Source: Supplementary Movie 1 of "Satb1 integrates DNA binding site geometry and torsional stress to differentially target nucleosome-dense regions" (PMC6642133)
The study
The authors combine live-cell imaging and deep sequencing to ask how Satb1, a transcription factor with several DNA-binding domains (CUT1, CUT2 and a homeodomain), interacts with chromatin. They compare the full-length protein with versions lacking some domains.

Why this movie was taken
It is the full-length Satb1 example in a set of four single-molecule movies; the other three show truncated versions. Satb1 is fused to eGFP and kept at low expression so that single molecules can be seen. The cells are most likely MCF-10A human breast epithelial cells, which lack native Satb1; the movie's own description does not name them. Imaging is HiLo-TIRF at 20 Hz, at 37 °C. Left panel: fluorescence, apparently in inverted contrast (signal dark), with detected particles circled. Right panel: the corresponding trajectories on white. The meaning of blue versus green circles is not stated. The printed clock runs from 0 to 40 s; scale bar 2.0 µm.

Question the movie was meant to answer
How do individual full-length Satb1 molecules move in the nucleus, and how long can each be followed?

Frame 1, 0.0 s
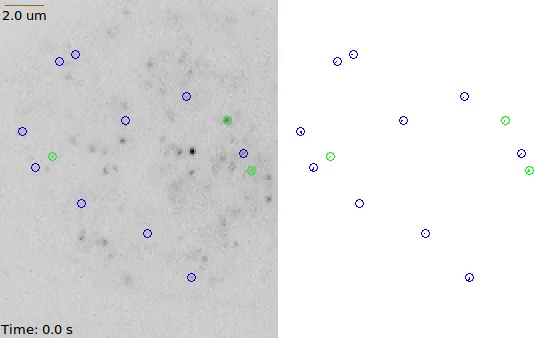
The system is the nucleus of a cell, probably an MCF-10A breast epithelial cell, carrying a few copies of full-length Satb1 fused to eGFP. A transcription factor of this kind typically alternates between diffusing through the nucleoplasm, touching DNA briefly and non-specifically, and staying longer at preferred sites. Satb1 can grip DNA through CUT1, CUT2 and its homeodomain, and other work shows that its N-terminal region lets it dimerize [PMC7873079], with DNA-bound dimers proposed to join as tetramers [PMC9663569]. The movie probes how far each molecule moves and how long it stays visible, although a track can end by unbinding, by leaving the thin illuminated layer or by eGFP bleaching.

At the start, Satb1 is scattered as dozens of separate spots across roughly 13 µm, about the span of a nucleus, with no visible nuclear outline. The compact spots are probably molecules held nearly still on chromatin, because a freely diffusing protein would smear during an exposure approaching the 50 ms frame interval. The fainter, broader patches may be moving or out-of-focus molecules. One much stronger spot near the middle could hold several Satb1 copies or simply be better focused. Only thirteen positions are circled, many over very weak signal while strong spots go unmarked, so the tracks sample the population incompletely. A single frame cannot show motion or residence time.

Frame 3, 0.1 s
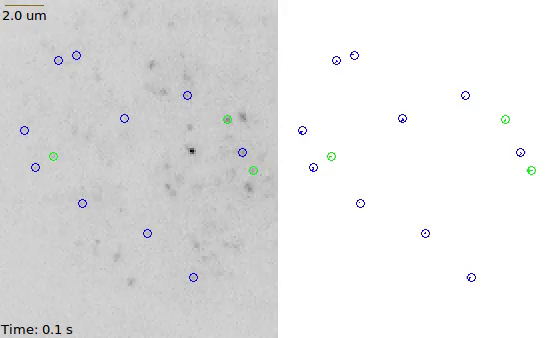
Satb1 appears split between a few molecules that stay put and many that change places within about 0.1 s. The strongest spot holds its position, and the clearest tracked molecule, toward the nuclear edge, shifts by well under 0.1 µm while dimming by about a quarter. Such confinement fits Satb1 held on chromatin that jiggles slightly. All thirteen tracks persist, with steps of roughly 0.1 µm or less, but over weak signal much of this could be localization error.

Most other spots, including several compact ones beside the strongest spot, are gone or much weaker, while new ones have appeared elsewhere. Bleaching alone would not supply new spots, so molecules are probably diffusing through the thin illuminated layer, perhaps pausing briefly on DNA; a few may simply have moved, but unmarked spots cannot be matched reliably. My earlier reading that compact spots were mostly chromatin-bound was too generous: sharpness can reflect only a momentary pause. Longer residence remains untested.

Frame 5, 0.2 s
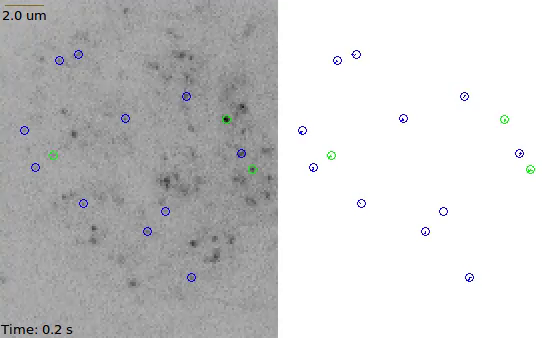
The brightest Satb1 spot leaves view within about 0.1 s, after holding its place through the first two frames, so its visible stay was short. Unbinding and diffusing out of the thin illuminated layer, or eGFP bleaching, would each explain this. If it held several copies, their near-simultaneous loss would fit departure together better than independent bleaching, but that is a guess.

All thirteen tracked molecules remain, mostly with steps of about 0.1 µm or less, and one track begins over weak signal. The molecule toward the nuclear edge barely moves and is the best candidate so far for Satb1 held on chromatin. It looks stronger only because the display rescales once the brightest spot is lost; measured against the noise, its signal is almost unchanged since 0.1 s. A few unmarked spots reappear near their old positions, while others appear in new places, including a loose group near the centre, so exchange with diffusing Satb1 remains likely.

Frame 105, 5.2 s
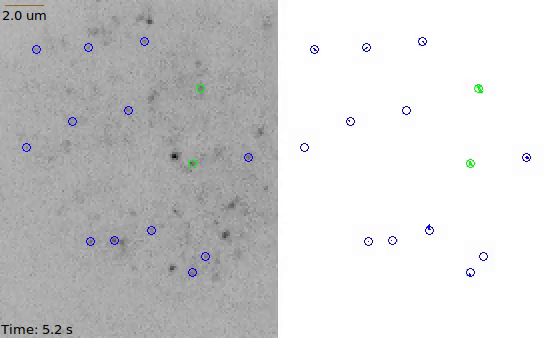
Full-length Satb1 now separates into brief visits and a minority of second-scale stays. Every track present at 0.2 s has ended by 5.2 s, while new ones have been picked up throughout the nucleus. The strong molecule near the nuclear edge is followed until 2.6 s, and its neighbour until 3.5 s. A later molecule toward the lower nucleus is followed from 0.3 to 4.8 s, about 4.5 s, wandering only about 0.3 µm before its track ends.

Such confinement fits Satb1 held on slowly moving chromatin, probably through several DNA-binding domains, although this movie cannot show which. Most other tracks are shorter, consistent with transient DNA contacts. These are minimum stays, since bleaching or leaving the illuminated layer also ends tracks, and missed detections split them: at the lowest long-lived site, signal persists in place across breaks between successive tracks. The circle classes probably reflect track duration, as two of them mark the longer-lived tracks.

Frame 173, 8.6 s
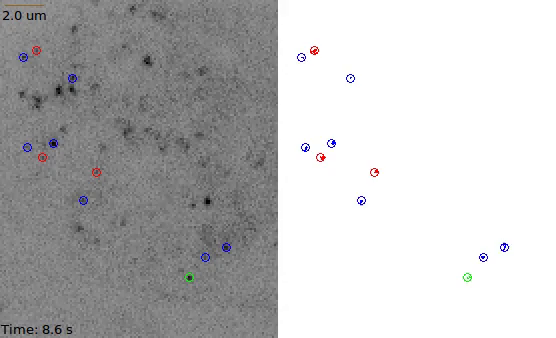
Full-length Satb1 keeps exchanging rapidly with the nucleoplasm, while a few weak signals stay confined for seconds. Strong spots turn over fastest: one tracked molecule toward the right side of the nucleus holds still from 6.9 to 7.4 s and is gone by 8.0 s, and different bright spots, several clustered at the left, are visible at 8.6 s. Brief DNA contacts probably explain most of these visits. One track lasts from 5.6 to 8.2 s with almost no displacement, and another has persisted since 6.2 s, consistent with chromatin-held Satb1. The darker background is display scaling, not accumulation.

Several weak positions tracked at 5.2 s are occupied again within about 0.1 µm at 8.6 s, sometimes in another circle class. At two of them, one at the left edge and one in the lower nucleus, signal persists through the breaks between tracks. Broken tracks of one continuously held molecule are therefore likelier than repeated binding, and my earlier equation of lost tracks with brief visits was too simple. A barely begun track already carries a longer-lived class, so the classes do not mark elapsed time; total duration remains possible.

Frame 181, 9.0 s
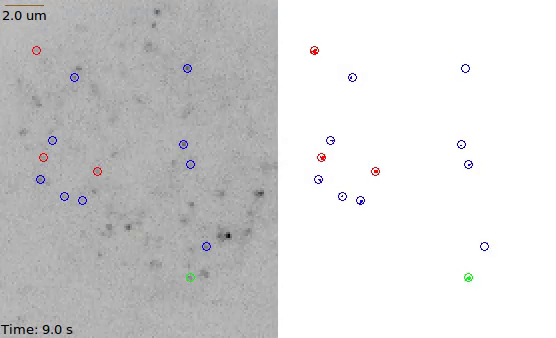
Satb1 continues its fast exchange: over 0.4 s most strong spots are replaced while a smaller set stays in place. The bright group at the left of the nucleus is largely gone by 8.8 s, and strong signals elsewhere in the lower nucleus show no clear continuity, as expected if molecules diffuse through the illuminated layer and only pause on DNA.

Six of eleven tracked molecules persist, shifting about 0.1 µm or less, which fits chromatin-held Satb1, although most sit over weak signal. The one at the lower nucleus dims sharply while staying put. Drift out of focus, loss of one of several copies or replacement by a weaker neighbour could explain this, with display scaling contributing. The strong molecule at the left disappears, and a new weak track starts about 0.2 µm away, so rebinding nearby or a different molecule is possible.

The brightest spots remain untracked, probably because the linking favours small steps, so the tracks likely over-represent slow Satb1.

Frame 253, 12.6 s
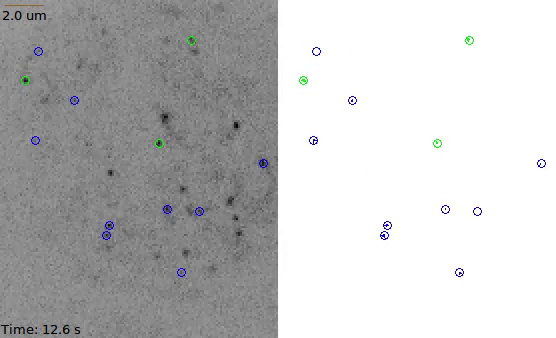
Full-length Satb1 now gives its clearest evidence of second-scale chromatin binding. Two bright molecules, one at the left of the nucleus and one at the upper right, are tracked from about 9.5 to 12.6 s, and a central one from 10.5 s. All three remain within about 0.1 µm, as expected if DNA anchors them, and none has yet lost its track. Other bright spots still change within 0.6 s, probably brief contacts by diffusing Satb1.

Several weaker stays end, and they are longer: three left-hand tracks finish after about 4.8, 4.4 and 5.7 s. The last, at the upper left, is followed almost at once by a new track in the same place. More striking, three sites lit since the start of the movie go dark in place: one in the lower nucleus near 9.7 s, another there near 10.6 s, and one at the left edge near 11.9 s. If each is one molecule, Satb1 can stay visible on chromatin for about 10–12 s, split by the tracking into several shorter tracks. Their disappearance argues against fixed background. The lower one ending near 10.6 s is weak at 9.0 s but strong in the same place at 9.6 s, so dimming need not mean unbinding.

Contrary to my last note, bright Satb1 is tracked when it stays put; the classes again fit total track duration.

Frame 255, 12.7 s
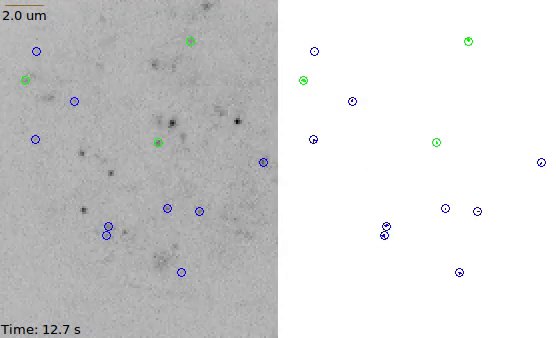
Over about 0.1 s, full-length Satb1 again divides into a held fraction and a fast one. All twelve tracked molecules keep their places to within about 0.1 µm, including the three second-scale stays, as expected for Satb1 on chromatin. In contrast, the row of spots at the right of the lower nucleus vanishes and new ones appear at the left, probably diffusing molecules pausing briefly on DNA. The two strongest untracked signals reappear about 0.5 and 0.2 µm from their former positions; each could be one molecule moving or a replacement.

The three long-lived molecules look weaker, but this is mostly display rescaling. Measured against the noise, the central and upper-right ones do not fade in this step and the left one drops only slightly; the upper-right one had already weakened by 12.5 s. So there is no sign yet that they are letting go. A steady but uncircled spot shows that my claim that bright Satb1 is tracked when it stays put was too broad; a minimum-duration filter might exclude it.

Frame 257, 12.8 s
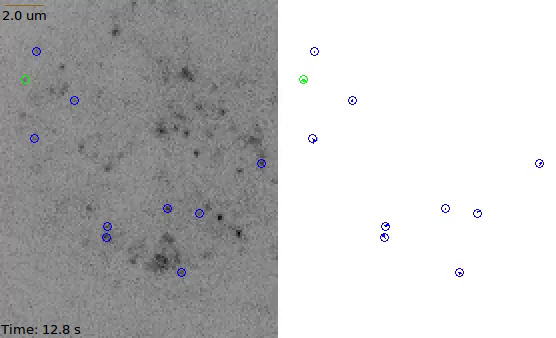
Two of the three second-scale Satb1 stays now end within about 0.1 s, giving minimum visible stays of about 3.1 s for the upper-right molecule and 2.2 s for the central one. The upper-right one had weakened since 12.5 s, which could be a move out of focus before the loss. The central one kept full strength until 12.7 s and then drops straight to background, an abrupt ending that fits unbinding or single-step eGFP bleaching. Neither site now holds a clear spot. The left long-lived molecule remains within about 0.1 µm, over weak signal. A whole-field focus shift is less likely, since nine other tracks also continue with steps of roughly 0.1 µm or less.

Diffusing Satb1 turns over just as quickly: the two strongest untracked spots disappear, and two compact ones appear at the right of the lower nucleus, probably pausing briefly on DNA. A diffuse lower group strengthens where faint signal already lay, so several molecules may visit that region repeatedly. Display rescaling exaggerates this gain and the many weak spots in the upper centre, so neither shows accumulation.

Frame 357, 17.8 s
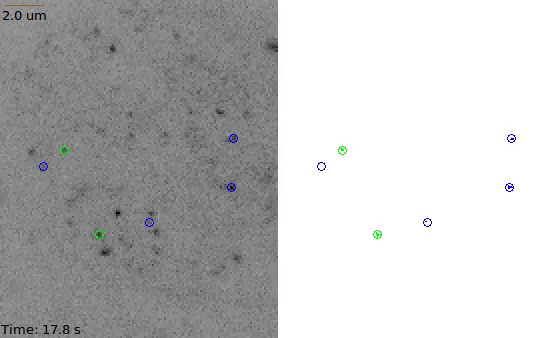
Full-length Satb1 adds two more second-scale stays while the rest of the population turns over. One molecule in the upper nucleus is tracked from 13.4 to 17.6 s, about 4.2 s, moving only about 0.1 µm. One in the lower nucleus is held from 15.3 to 17.8 s and is still present. The latter is strong, nearly vanishes at 16.2–16.3 s, then returns in place, which favours eGFP blinking or small focus shifts of a chromatin-held molecule over unbinding, though replacement at the same site is possible.

The left long-lived molecule loses its track after 13.4 s, having been visible for 3.9 s. Another left site is tracked from 14.6 s, loses its track for about 0.1 s at 16.4 s, and is tracked again in a different class to 17.8 s, so one stay is probably broken into two tracks. The diffuse lower group is gone by 13.6 s, so it was transient. Tracks fall from ten to six, and strong spots, tracked or not, are now a little over half as frequent as at the start, so bleaching is probably thinning the visible pool.

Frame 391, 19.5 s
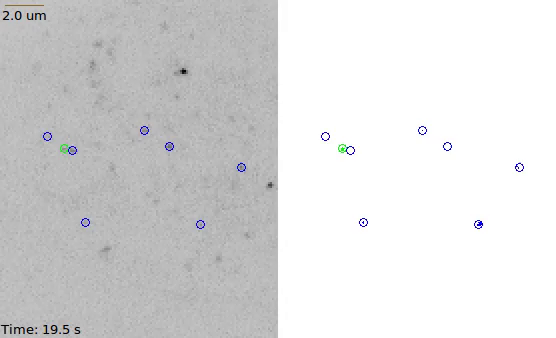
Full-length Satb1 continues to exchange on sub-second to second scales, while a few molecules stay put. The strong lower molecule is gone by 18.1 s, giving a minimum visible stay of about 2.5 s. A strong molecule at the right of the nucleus stays within about 0.1 µm from 17.8 s, fluctuating in brightness, and loses its track by 19.0 s; a weaker molecule on the same side is lost after 18.6 s. Such confinement fits DNA contacts, but the endings could be unbinding, axial escape or bleaching. Three upper molecules appear between 18.4 and 19.0 s and lose their tracks by 19.5 s, probably transient binding.

One lower-right track lasts from at least 18.1 to 19.5 s, and the left long-lived track continues, both nearly immobile but over weak signal. A second track begins about 0.4 µm from the left one, too far for localization error alone, so a neighbouring molecule is plausible.

Tracks rise from six to eight, but this is a short-term fluctuation around a level about half that of the first seconds, so it does not argue against bleaching. The sparser look at 19.5 s is largely display scaling set by one bright spot.

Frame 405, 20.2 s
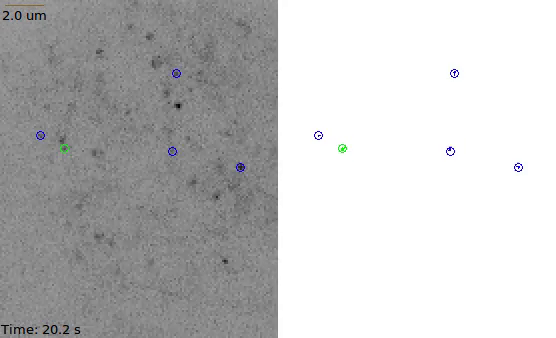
Full-length Satb1 keeps a held fraction while short contacts turn over around it. At the right of the nucleus, one tracked molecule stays within about 0.1 µm from 19.5 to 20.2 s. Its signal is strong at 19.6 s, falls to background at 19.7 s and is back by 19.8 s in the same place, which fits eGFP blinking or a brief focus shift while it stays on chromatin. A central one is strong for most of 19.5–19.9 s, then dims without moving, so brightness again is a poor guide to binding. The left long-lived track also persists over weak signal, but its neighbour shifts about 0.3 µm between 19.6 and 19.8 s and is lost by 20.1 s, suggesting looser attachment or mislinking.

The lower-right track ends between 19.6 and 19.8 s, a minimum stay of about 1.5 s, by unbinding, axial escape or bleaching.

The upper nucleus is visited repeatedly by short-lived spots, probably diffusing Satb1. One strong spot there holds still from 20.0 to 20.2 s yet is never circled, which supports a minimum-duration filter over my earlier suggestion that linking simply favours small steps.

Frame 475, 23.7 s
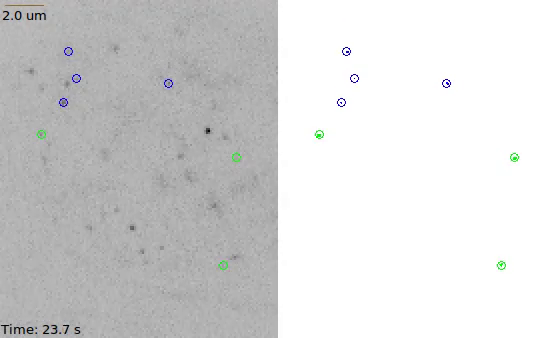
Full-length Satb1 shows how the tracking breaks up one long occupancy. The left track followed since 16.5 s makes an excursion of roughly 0.4 µm at 20.8 s and ends. A new track with a fresh trail starts at the old place by 21.1 s and lasts to 23.3 s. Signal stays at the site through the short untracked interval, so one molecule was probably held there throughout, visible for at least 6.8 s, and the excursion was probably a brief link to a spot passing beside it. Replacement by another molecule is possible.

New stays begin as others end. The right-hand molecule loses its track between 20.8 and 21.4 s, and another is held about 0.4 µm away from 22.0 to 23.7 s. The long site's left neighbour also keeps its signal across a change of track near 21.6 s, so it too was probably held and not rebound. A strong lower molecule appears at 22.6 s, nearly vanishes at 22.8 s, then continues at moderate strength in place.

Other bright Satb1 spots turn over within about 0.6 s, probably through brief contacts. The right-hand track's early class again fits one based on total duration.

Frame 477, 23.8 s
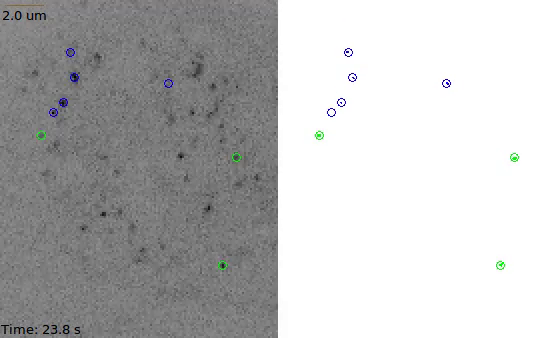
Full-length Satb1 again shows a held set and a fast set over about 0.1 s. All seven tracked molecules persist with steps of about 0.15 µm or less, consistent with chromatin anchoring, although the right-hand, left and upper-central ones still sit over weak signal. The lower-right molecule goes from barely visible to strong almost in place, so a weak stretch within a track need not mean unbinding. An upper-left track also turns strong, but an unmarked spot lay about 0.5 µm away, so that molecule may have moved in and been linked.

The brightest spot, uncircled in the right half of the nucleus, leaves no clear spot at its site, probably by diffusing away or bleaching. Its loss rescales the display and exaggerates many gains, yet a strong lower spot still fades in place, a real dimming. A patchy group appears in the upper nucleus over faint earlier haze, probably several molecules passing through focus. One new track starts beside a held molecule at the left, too recent to call a stay.

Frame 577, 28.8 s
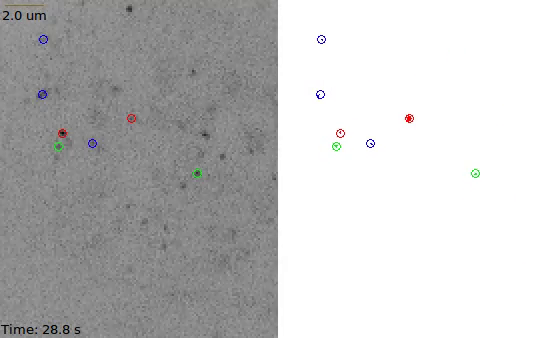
Full-length Satb1 now gives its cleanest long stay: one central molecule holds within about 0.1 µm from at least 24.6 to 28.8 s and is still tracked. Its signal is weak at first, strong at 26.3 and 27.2 s, then weak again in place. Chromatin anchoring with eGFP blinking or small focus shifts would explain this, although replacement at the same site is possible.

Shorter stays surround it. An upper-left molecule is held from 24.7 to 27.5 s, while the lower-right one lasts until 25.5 s, 2.9 s in all, ending through unbinding, axial escape or bleaching. Two left-hand molecules and one in the right half hold their places from 28.0 to 28.8 s.

Elsewhere, loose bright groups come and go within about 0.8 s, probably diffusing Satb1 pausing briefly. The number of tracks swings from four to ten and back to seven, but strong spots are now only about 40% as frequent as at the start, so the visible pool is being depleted, most simply by bleaching. The central track already carried its class when barely begun, again fitting classes set by total duration.

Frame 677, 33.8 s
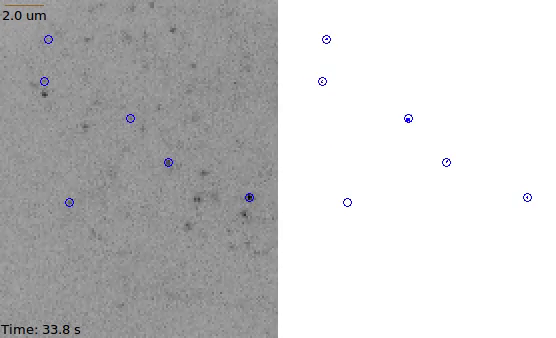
Two full-length Satb1 molecules show that a lost track need not mean an empty site. The central track ends at 30.7 s after 6.1 s, but signal remains at the same place through the untracked 30.8–32.0 s, even briefly strong at 31.4 s, and a new track covers it from 32.1 s to 33.8 s. One molecule therefore probably stayed on chromatin from 24.6 s, at least 9.2 s, unless another replaced it between frames. The left-hand molecule is tracked from 28.0 to 33.4 s, about 5.4 s; it weakens after 29 s, flares again at 32.0 s, and still gives signal in place at 33.8 s. Such confinement fits chromatin anchoring, with eGFP blinking or small focus shifts behind the fluctuations.

Around them, the right-half molecule ends after about 2.6 s, while sites right of centre and at the lower left are occupied from 32.2 to 33.8 s. A strong upper-right group at 33.0 s has gone within 0.8 s, probably diffusing Satb1 pausing briefly. The track count swings widely and ends at six, but strong spots keep thinning, to about 30% of their starting frequency, as expected from bleaching.

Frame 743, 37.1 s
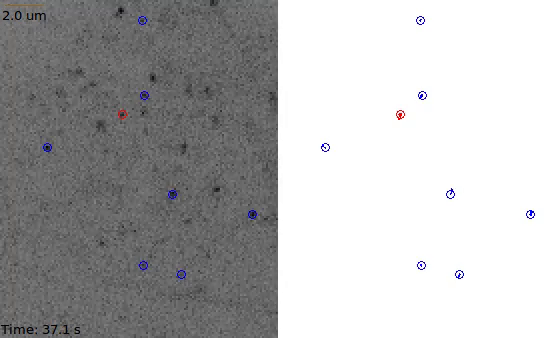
Full-length Satb1 starts another long stay as most earlier tracks end: five of the six molecules tracked at 33.8 s are lost by 34.4 s. The long-lived central signal vanishes between 33.9 and 34.1 s, just as a molecule appears about 0.5 µm away. A short hop to a neighbouring site, or movement of the chromatin, would explain that coincidence, though a new arrival is possible. The new molecule is held within roughly 0.2 µm from 34.1 to 37.1 s and is still tracked. It is strong almost at once, drops out for one frame at 34.4 s, then fluctuates in place, as expected for chromatin-held Satb1 with eGFP blinking or small focus shifts.

Two left-hand sites stay occupied for about 2.2 and 2.8 s, each as two tracks split by a single missed frame. A lower site is likewise tracked in three pieces from 33.9 to 37.1 s, so missed detection or blinking is likelier than rebinding. The strong central-lower molecule holds still until 36.6 s, then shifts about 0.3 µm, perhaps with mobile chromatin or by a short hop. Uncircled bright spots still turn over within about 0.6 s, probably brief contacts.

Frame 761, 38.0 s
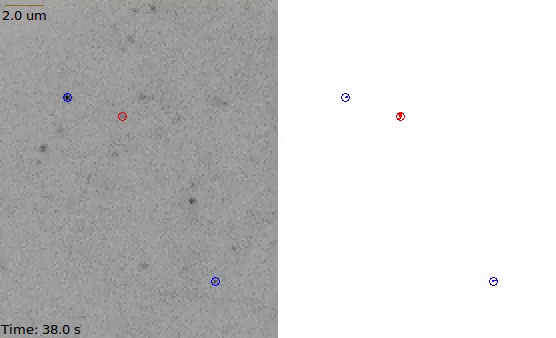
Full-length Satb1 loses most of its tracked contacts within about 0.5 s: seven of the eight molecules tracked at 37.1 s are lost by 37.6 s, including the central-lower one that had just shifted. The exception is the long-lived upper-central molecule, followed since 34.1 s and still confined to roughly 0.2 µm. Its signal rises about twofold from 37.2 to 37.7 s and then falls back in place, again fitting chromatin anchoring with blinking or small focus shifts.

A lost track does not always leave an empty site. Uncircled spots appear within about 0.2 µm of the ended left track from 37.7 to 38.0 s, and near one ended lower track at 37.6 and 38.0 s. Recovery from blinking, rebinding or replacement could explain both.

Two new molecules are held for about 0.4–0.6 s. Tracks fall to three. Untracked spots keep arriving, but they too are only about a quarter as frequent as at the start, so bleaching has clearly thinned the pool, while the sudden loss of several tracks at once is within the usual fluctuation.

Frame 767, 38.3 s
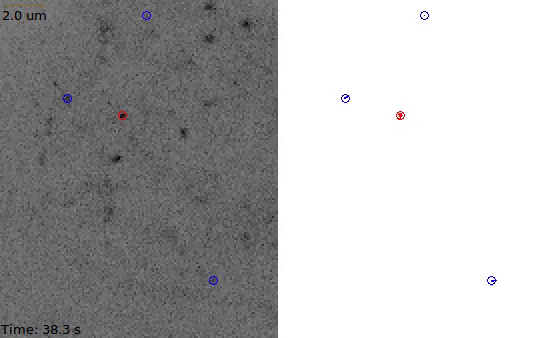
Full-length Satb1 keeps its three tracked molecules in place while the faster fraction turns over around them. The upper-central molecule, now followed for about 4.2 s, neither moves nor clearly changes strength; it looks stronger at 38.3 s mainly because the display rescales as brighter spots leave. The left molecule does change: it is strong until 38.2 s, then about fourfold weaker in the same place. A whole-field focus shift cannot easily explain a drop in one and not the other, so eGFP blinking, bleaching of one of several copies or a small axial movement of that molecule is likelier. The lower-right molecule also fades in place, clear at 38.0 and 38.1 s and weak from 38.2 s, as expected near the end of a short contact or with a drift out of focus.

Most other Satb1 appears to be diffusing. The uncircled spot in the right half of the nucleus is still strong at 38.1 s about 0.3 µm away; only a faint patch, about 0.6 µm farther on, remains at 38.2 s. Several strong upper spots appear by 38.3 s, one near a weaker spot at 38.2 s. One new weak track is too young to call binding. The darker background is display scaling.

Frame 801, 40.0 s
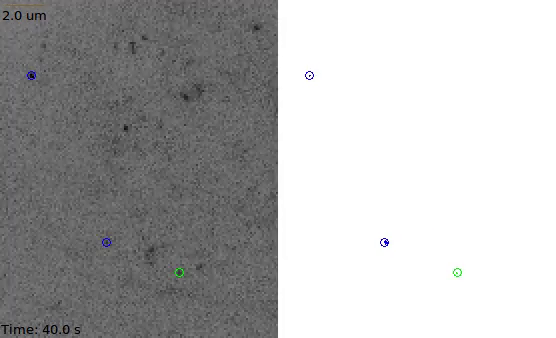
Full-length Satb1 ends the movie with a few molecules held and the rest turning over, but from a much smaller visible pool than at the start. The upper-central molecule stays within roughly 0.2 µm until 39.2 s and loses its track by 39.3 s, a minimum stay of about 5.1 s. Its signal is at its usual strength at 39.2 s and at background 0.1 s later, so this end is abrupt, fitting unbinding or single-step eGFP bleaching. A second molecule, about 0.8 µm away, holds from 38.5 to 38.9 s and is gone by 39.2 s, probably a brief contact.

A weak lower molecule is held from 38.9 to 40.0 s and two strong ones from about 39.6 s, so the recording's end cuts these three stays short. Strong uncircled spots in the right half vanish within about 0.3 s, probably diffusing Satb1.

The newest track already carries a longer-lived class after only 0.3 s, while the lower one, 1.1 s old, carries the shortest. Since every other complete track fits classes set by total duration, tracking probably continued beyond this clip.

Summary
Full-length Satb1 appears to alternate between diffusing through the nucleus and being held on chromatin. A few eGFP-tagged copies pass through the thin illuminated layer, and most strong spots are replaced within 0.1–0.6 s, as between 0.0 and 0.2 s, probably through passage and brief DNA contacts. A minority stay within about 0.1–0.2 µm for seconds. Three bright stays around 9.5–13.4 s lasted about 2.2, 3.1 and 3.9 s. The longest tracks lasted 4–6 s: the upper-left one from 6.7 to 12.4 s, the left-hand one from 28.0 to 33.4 s, the upper-central one from 34.1 to 39.2 s, and the central one from 24.6 to 30.7 s, the longest at 6.1 s. Held molecules often faded and recovered in place, and signal often remained where a track had stopped, so neither dimming nor a lost track reliably meant release. Some sites stayed lit for about 9–12 s. Tracks number 13 at 0.0 s, 13 at 9.0 s, 8 at 19.5 s, 7 at 28.8 s and 3 at 40.0 s. Strong spots fall from about 34 to about 8 per frame while static structure at the nuclear margin stays visible, so bleaching steadily depletes the pool, though arrivals continue to the end.

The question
Largely. Tracked Satb1 molecules mostly jiggle within 0.1–0.2 µm, while most strong spots turn over too fast to match: only about 30–45% are found again in place after 0.1 s, against about 3% by chance. Single tracks run from a few tenths of a second to 6.1 s, best shown by the bright molecules at 9.5–13.4 s and the central one at 24.6–30.7 s. The circle classes fit total track duration, roughly up to 2 s, 2–4 s and over 4 s. These are minimum visible times, not DNA residence times, because bleaching and axial escape end tracks and single missed frames split them. The tracks favour slow molecules (fewer than a tenth of strong spots are circled), so the movie gives neither a bound fraction nor a diffusion coefficient. In the companion movie of the N-terminal part alone, about one track or fewer is visible at a time and none exceeds about 2.2 s, although spots are plentiful, which fits holding by the DNA-binding domains. One cell per version does not allow the other truncations to be ranked.

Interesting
First, tracks break long occupancies into pieces. A left-edge site is lit from 0 to about 11.9 s, two lower sites from the start to about 9.7 and 10.6 s, and the central site from 24.6 to 33.9 s, with signal persisting between tracks and then going dark. I am fairly sure of the continuous signal, and fixed background is unlikely because the sites go dark; one molecule at each site is likely but not proven, since replacement by another could look the same. Two-colour sparse HaloTag-Satb1 labelling would test for exchange, and time-lapse with dark intervals would separate bleaching from release.

Second, held molecules change brightness in place: one right-hand molecule falls to background at 19.7 s and returns 0.1 s later, and the left one weakens fourfold at 38.3 s while others do not. I am fairly sure of the changes, not their cause: blinking, axial motion or exchange of oligomer subunits. Step-intensity analysis, H2B-eGFP and an oligomerization mutant would separate these.

Third, the central molecule's signal vanishes within 0.2 s as another appears about 0.5 µm away, near 34.0 s, and that one then stays 5.1 s. A local hop between binding sites is possible; confidence is low. Faster imaging with brighter dyes would catch the step. The loose groups of spots do not themselves show trapping domains: pairs 0.7–5 µm apart are no commoner within a frame than between frames seconds apart.

